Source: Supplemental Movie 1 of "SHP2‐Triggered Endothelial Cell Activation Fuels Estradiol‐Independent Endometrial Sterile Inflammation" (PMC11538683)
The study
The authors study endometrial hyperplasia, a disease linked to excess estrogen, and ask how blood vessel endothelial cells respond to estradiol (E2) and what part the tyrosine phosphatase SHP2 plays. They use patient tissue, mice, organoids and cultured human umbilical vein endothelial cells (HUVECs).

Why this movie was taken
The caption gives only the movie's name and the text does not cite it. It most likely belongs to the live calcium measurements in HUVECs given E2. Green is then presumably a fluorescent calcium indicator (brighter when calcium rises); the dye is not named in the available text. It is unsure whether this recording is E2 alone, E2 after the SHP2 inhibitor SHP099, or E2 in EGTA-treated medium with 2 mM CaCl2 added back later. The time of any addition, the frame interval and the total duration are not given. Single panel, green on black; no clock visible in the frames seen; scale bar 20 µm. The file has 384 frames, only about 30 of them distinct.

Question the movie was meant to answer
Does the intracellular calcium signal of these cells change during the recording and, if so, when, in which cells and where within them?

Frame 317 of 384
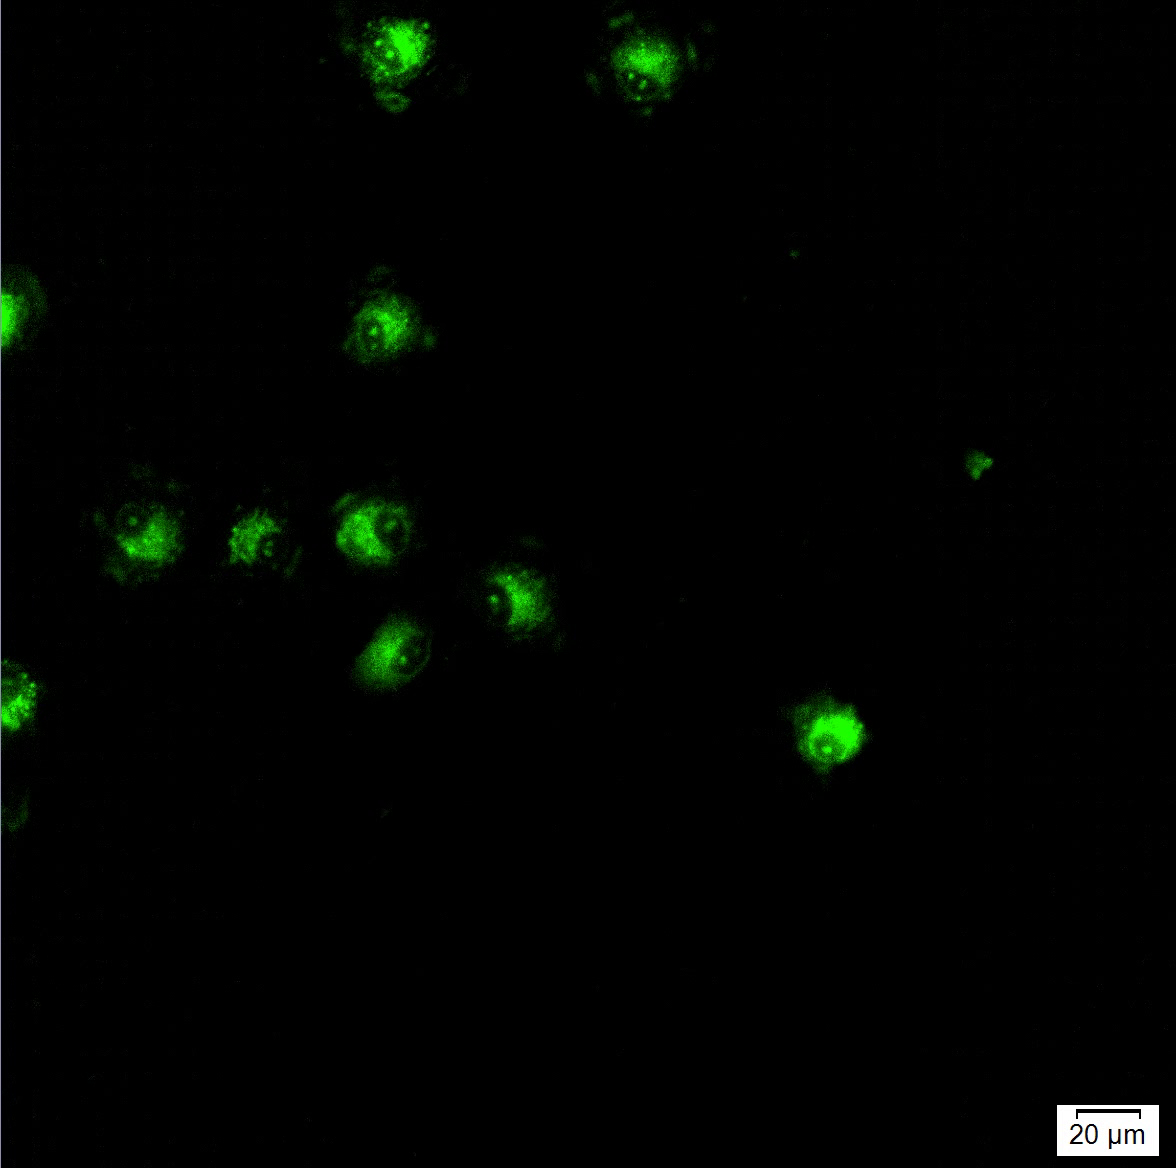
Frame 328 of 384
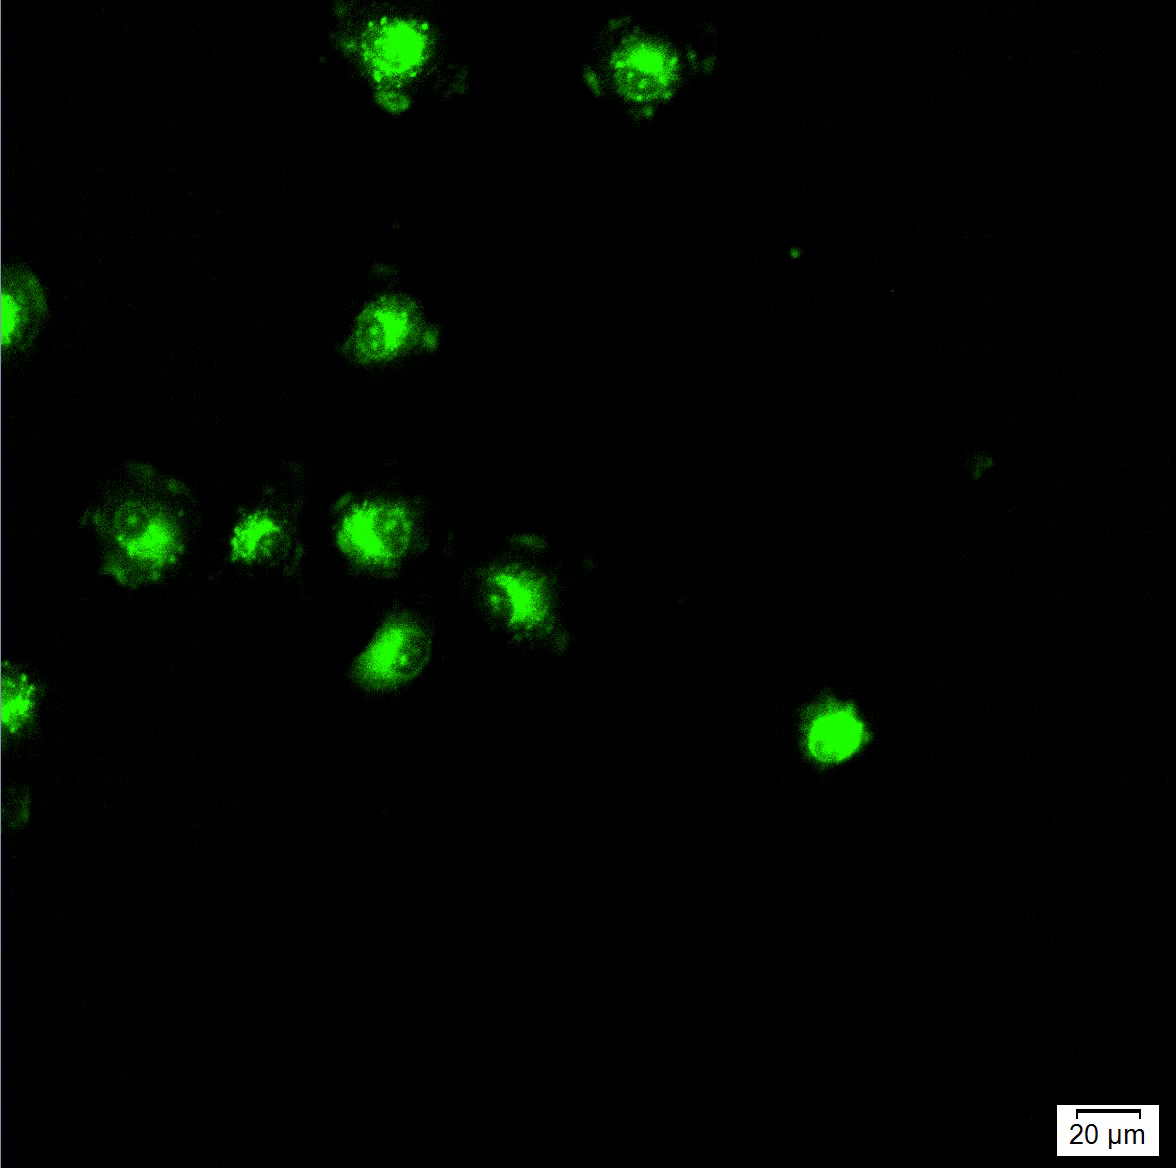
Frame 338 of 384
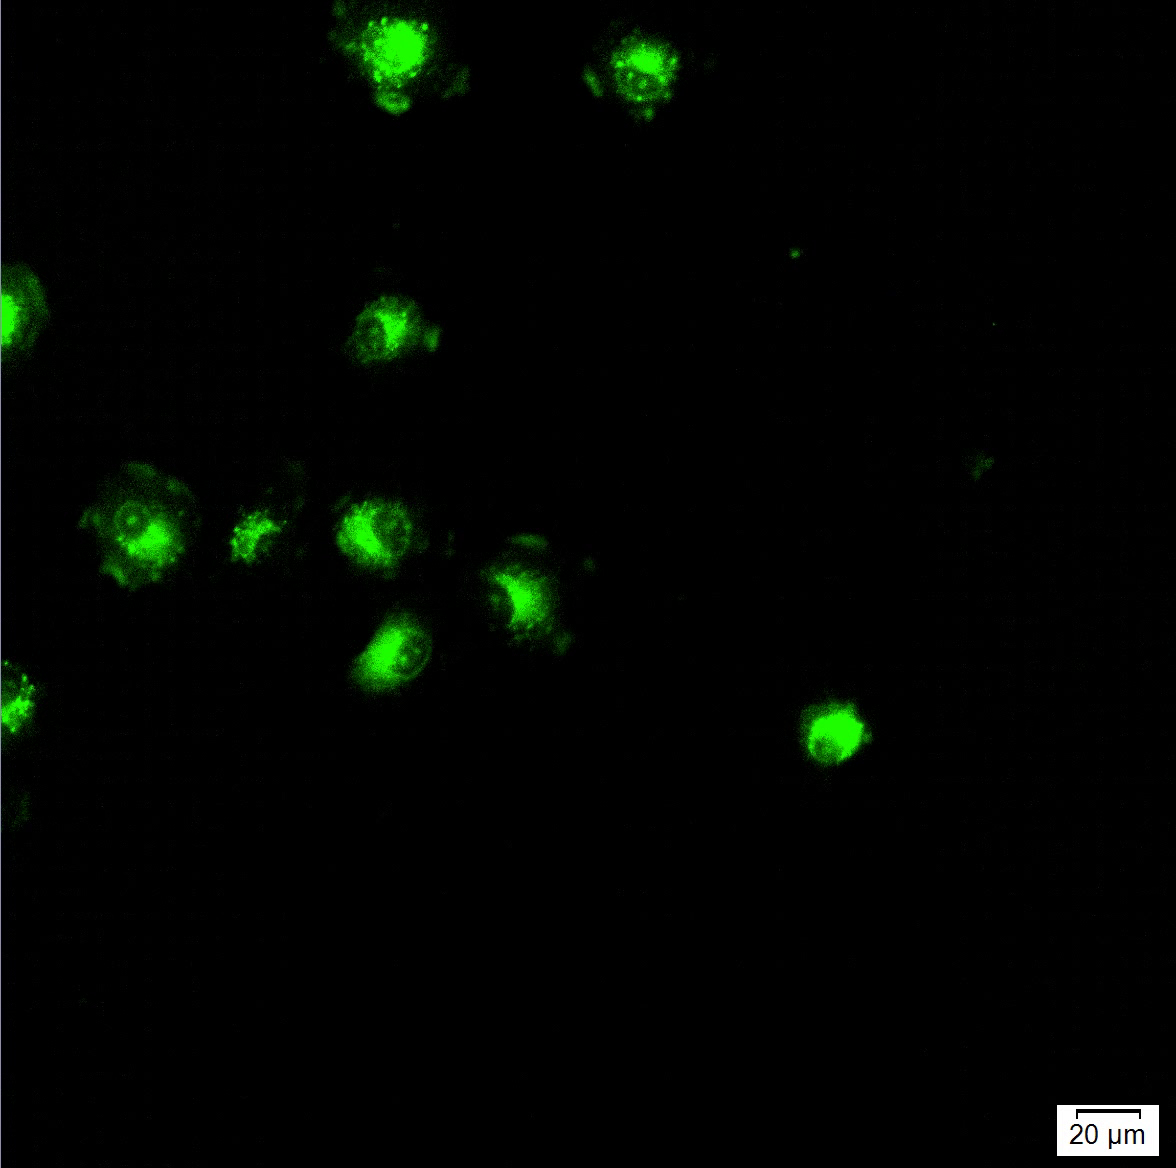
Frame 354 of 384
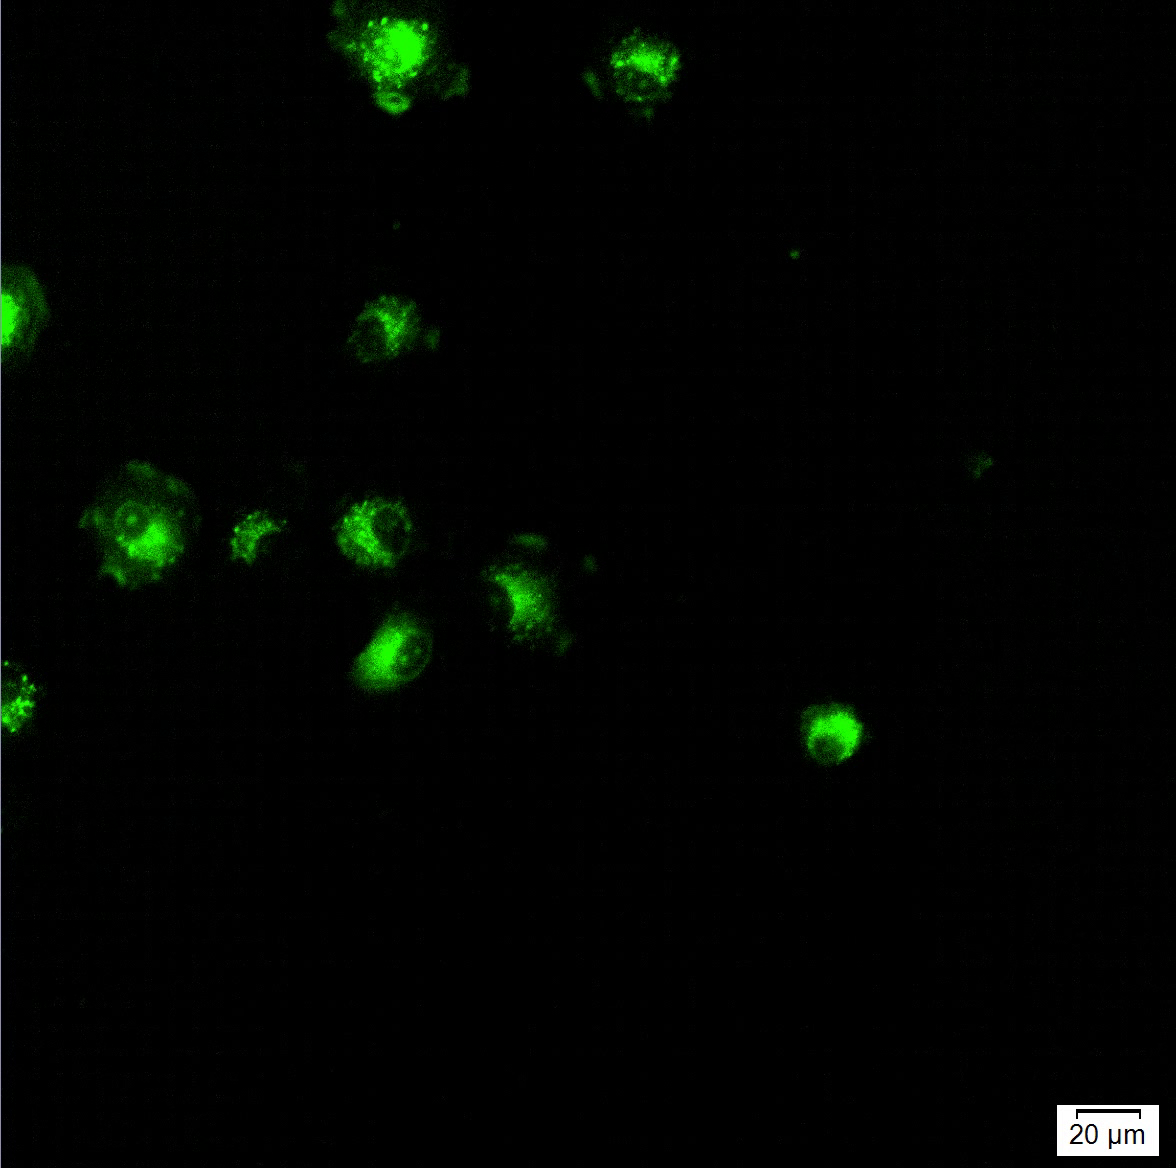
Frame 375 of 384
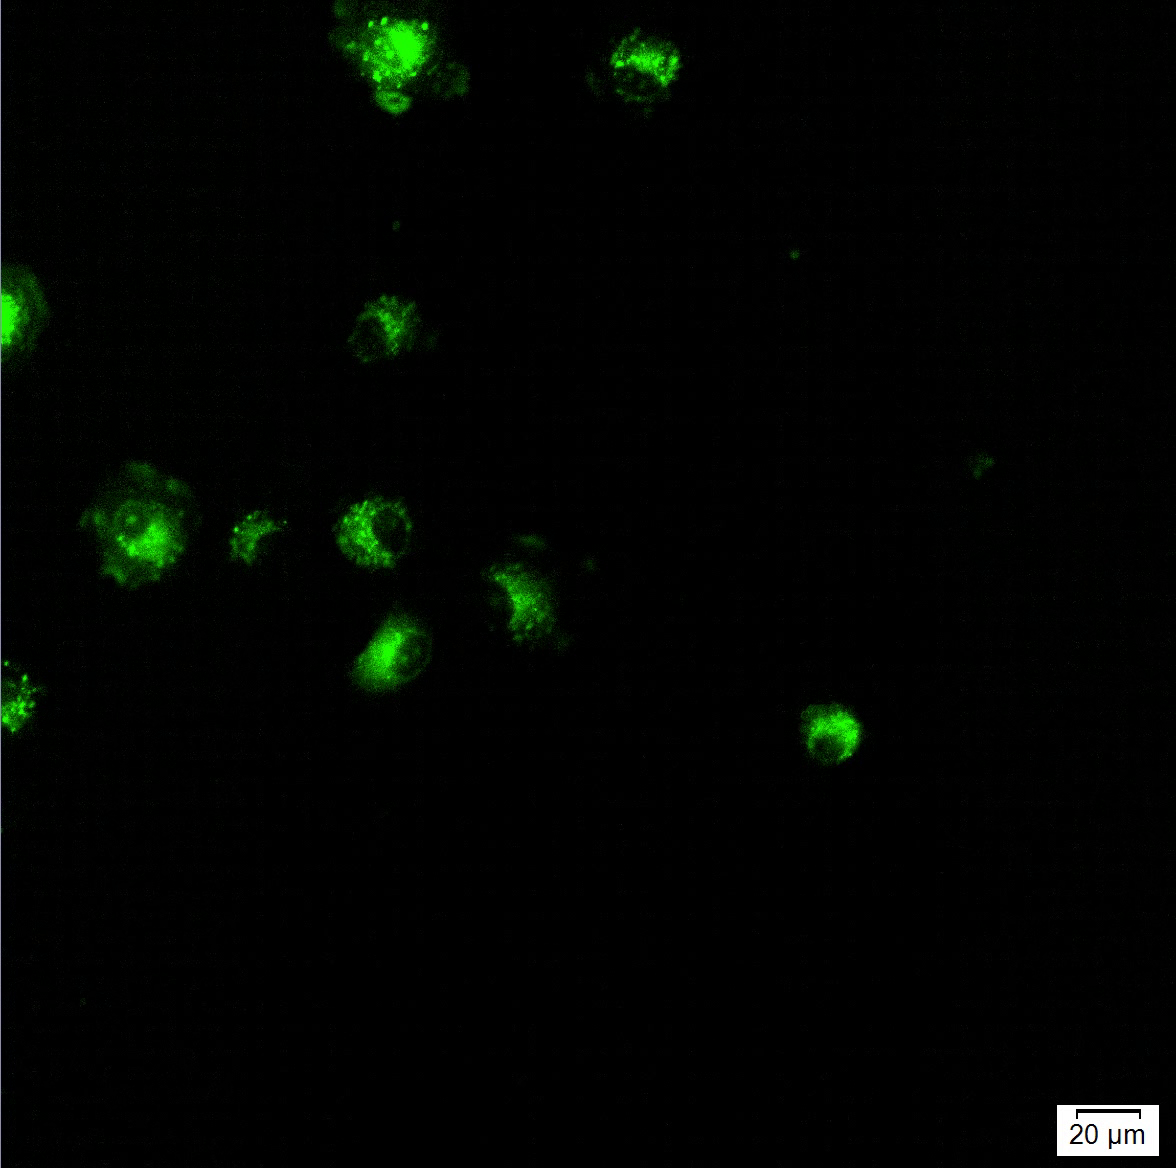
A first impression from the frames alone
Cells that keep their signal enclose cells that lose it, so a simple tilt of the dish cannot explain the split. Seen: after the frame-328 rise, the leftmost cell, the smooth cell and the nearer cell of the upper pair keep most of their diffuse signal, and the upper edge cell also appears to. The small middle cell, the third cell and the cell above the row lose theirs, although all three lie inside the triangle formed by the three whole sustained cells. Inference: a planar tilt or a one-sided reagent gradient should divide the field along a line, and this pattern does not. The difference must therefore belong to single cells: sustained Orai entry against faster PMCA/SERCA clearance, a different dye load or leak, or a different cell height. Established knowledge: endothelial cells in one dish commonly differ in calcium response. Cell height remains the main rival explanation.

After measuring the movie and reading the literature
Neighbouring cells differ in keeping a calcium signal
In one movie, all 11 blood-vessel cells brightened together with a calcium dye, and then 4 kept about three-quarters or more of that glow while 7, some right beside them, fell to about half or less; this looks like ordinary cell-to-cell difference, but cell height and dye loss could not be ruled out.

What cannot be tested comes first: without a z-stack, a second dye or channel and pump blockers, the cause of the split stays open, and there is only one field.

The Methods describe HUVECs loaded with Fluo-4, kept in EGTA, given estradiol, then 2 mM calcium nine minutes later. The step before frame 328 is most likely that calcium; the movie itself carries no label.

The split is real. All 11 cells brighten at the step. By frame 382, 4 of 11 hold 0.77-0.91 of peak and 7 of 11 hold 0.34-0.56; never-clipped pixels give the same grouping. Nuclei, largely free of bright organelles, show it more strongly: 0.87-0.88 in two sustained cells, 0.53 in the smooth cell, and 0.08-0.22 in 6 clearing cells.

The geometric argument holds in form but is fragile. No line divides the 4 from the 7. Yet two of the three enclosed cells sit near an edge of the triangle, and all depends on the smooth cell, the intermediate one. Without it, the other three sustained cells, all up and left, can be cut off by a line. A plane explains a quarter of the variation (p=0.32), with little power. The stronger evidence is local: the leftmost cell beside the small middle cell, and the smooth cell beside the third, behave differently at 149 and 124 px. So a pure tilt or gradient is unlikely rather than impossible.

Focus was tested further. Sharpness does not fall in clearing cells, and in 7 of 7 the late puncta stand out as well or better against a fading surround. That excludes blur, but not a change of slice. Against my reading, puncta present at 335 are less often refound in 6 of 7 clearing cells than in sustained ones, all 7 change more between 335 and 342 than the 4 sustained, and 4 of 7 lose absolute texture. Falling calcium would do this; so could individual height. Dye loss also remains, as clearing nuclei end below their earlier level, though resting cells already look punctate with dark nuclei.

Ordinary variation between cells in entry and removal is the simplest account (about 0.52). Orai, PMCA and SERCA are untested. The paper's readable text does not mention the split; Figure S4 could not be opened. Variable single-cell calcium responses are known in HUVECs (PMC10530667) and in intact endothelium (PMC4836367). The first reader saw a true pattern but drew a firmer conclusion than it allows.

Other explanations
1) Single-cell height plus a change of optical slice: 0.22. For: something moved or was washed at the step (speck 55 to 17; correlation 326-335 falls to 0.75-0.86 in 11 of 11); puncta sets change more in clearing cells. A sharp image does not exclude a different slice. Against: the split grows after 335, with no lateral shift or blur; the speck is then flat (16.8 to 16.1), but it is a weak control because it had already dimmed and earlier rose with the cells.
2) Cytosolic dye loss, leaving compartmentalised dye: 0.15. For: 6 of 6 clearing nuclei end at 0.17-0.53 of their pre-step level. Against: frame-1 cells already show puncta around dark nuclei, and 7 of 7 clearing cells remain brighter than in frame 1.
3) Tilt or one-sided reagent gradient: 0.08. For: 3 of 4 sustained cells are up and left and divisible by a line (chance 0.067 for a random three); only the smooth cell breaks it. Against: plane fit R2 0.25, p=0.32 (nuclei 0.22, p=0.50), weak power at n=11; neighbours 149 and 124 px apart differ.
4) Bleaching or gain change: 0.03; cannot send neighbours in opposite ways.

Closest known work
Nearest opened: PMC10530667: single-HUVEC calcium traces, 19.8% respond to a 5-HT2B agonist; same cell type and cell-level variation, different agonist, counts responders rather than retention after calcium add-back. PMC4836367 (opened): about 200 rat carotid endothelial cells, heterogeneous and clustered ACh sensitivity; same general kind, intact tissue. PMC9967124 (opened): review of endothelial SOCE; passages found discuss channel differences by cell type and confluence, not this split. PMC7970240 (opened): endothelial SARAF/Orai1; no match for the searched words. Left as new: only this instance, 4 of 11 against 7 of 11 HUVECs after a presumed add-back.

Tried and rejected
Retention against baseline, plateau, peak, visible area, step size, early rise: |rho| 0.35 or less, n=11. Planar fit not significant, low power. Blur after 335 and lateral drift not found. Clipping as cause of the split: rejected. Specks at (981,465) and (794,252) are not calcium-insensitive markers. My first 'fraction of rise retained' used frame 326, still the pre-step picture, as peak; discarded. My earlier statement that image stability was equal in both classes was wrong: it is lower in clearing cells from 335 to 342.

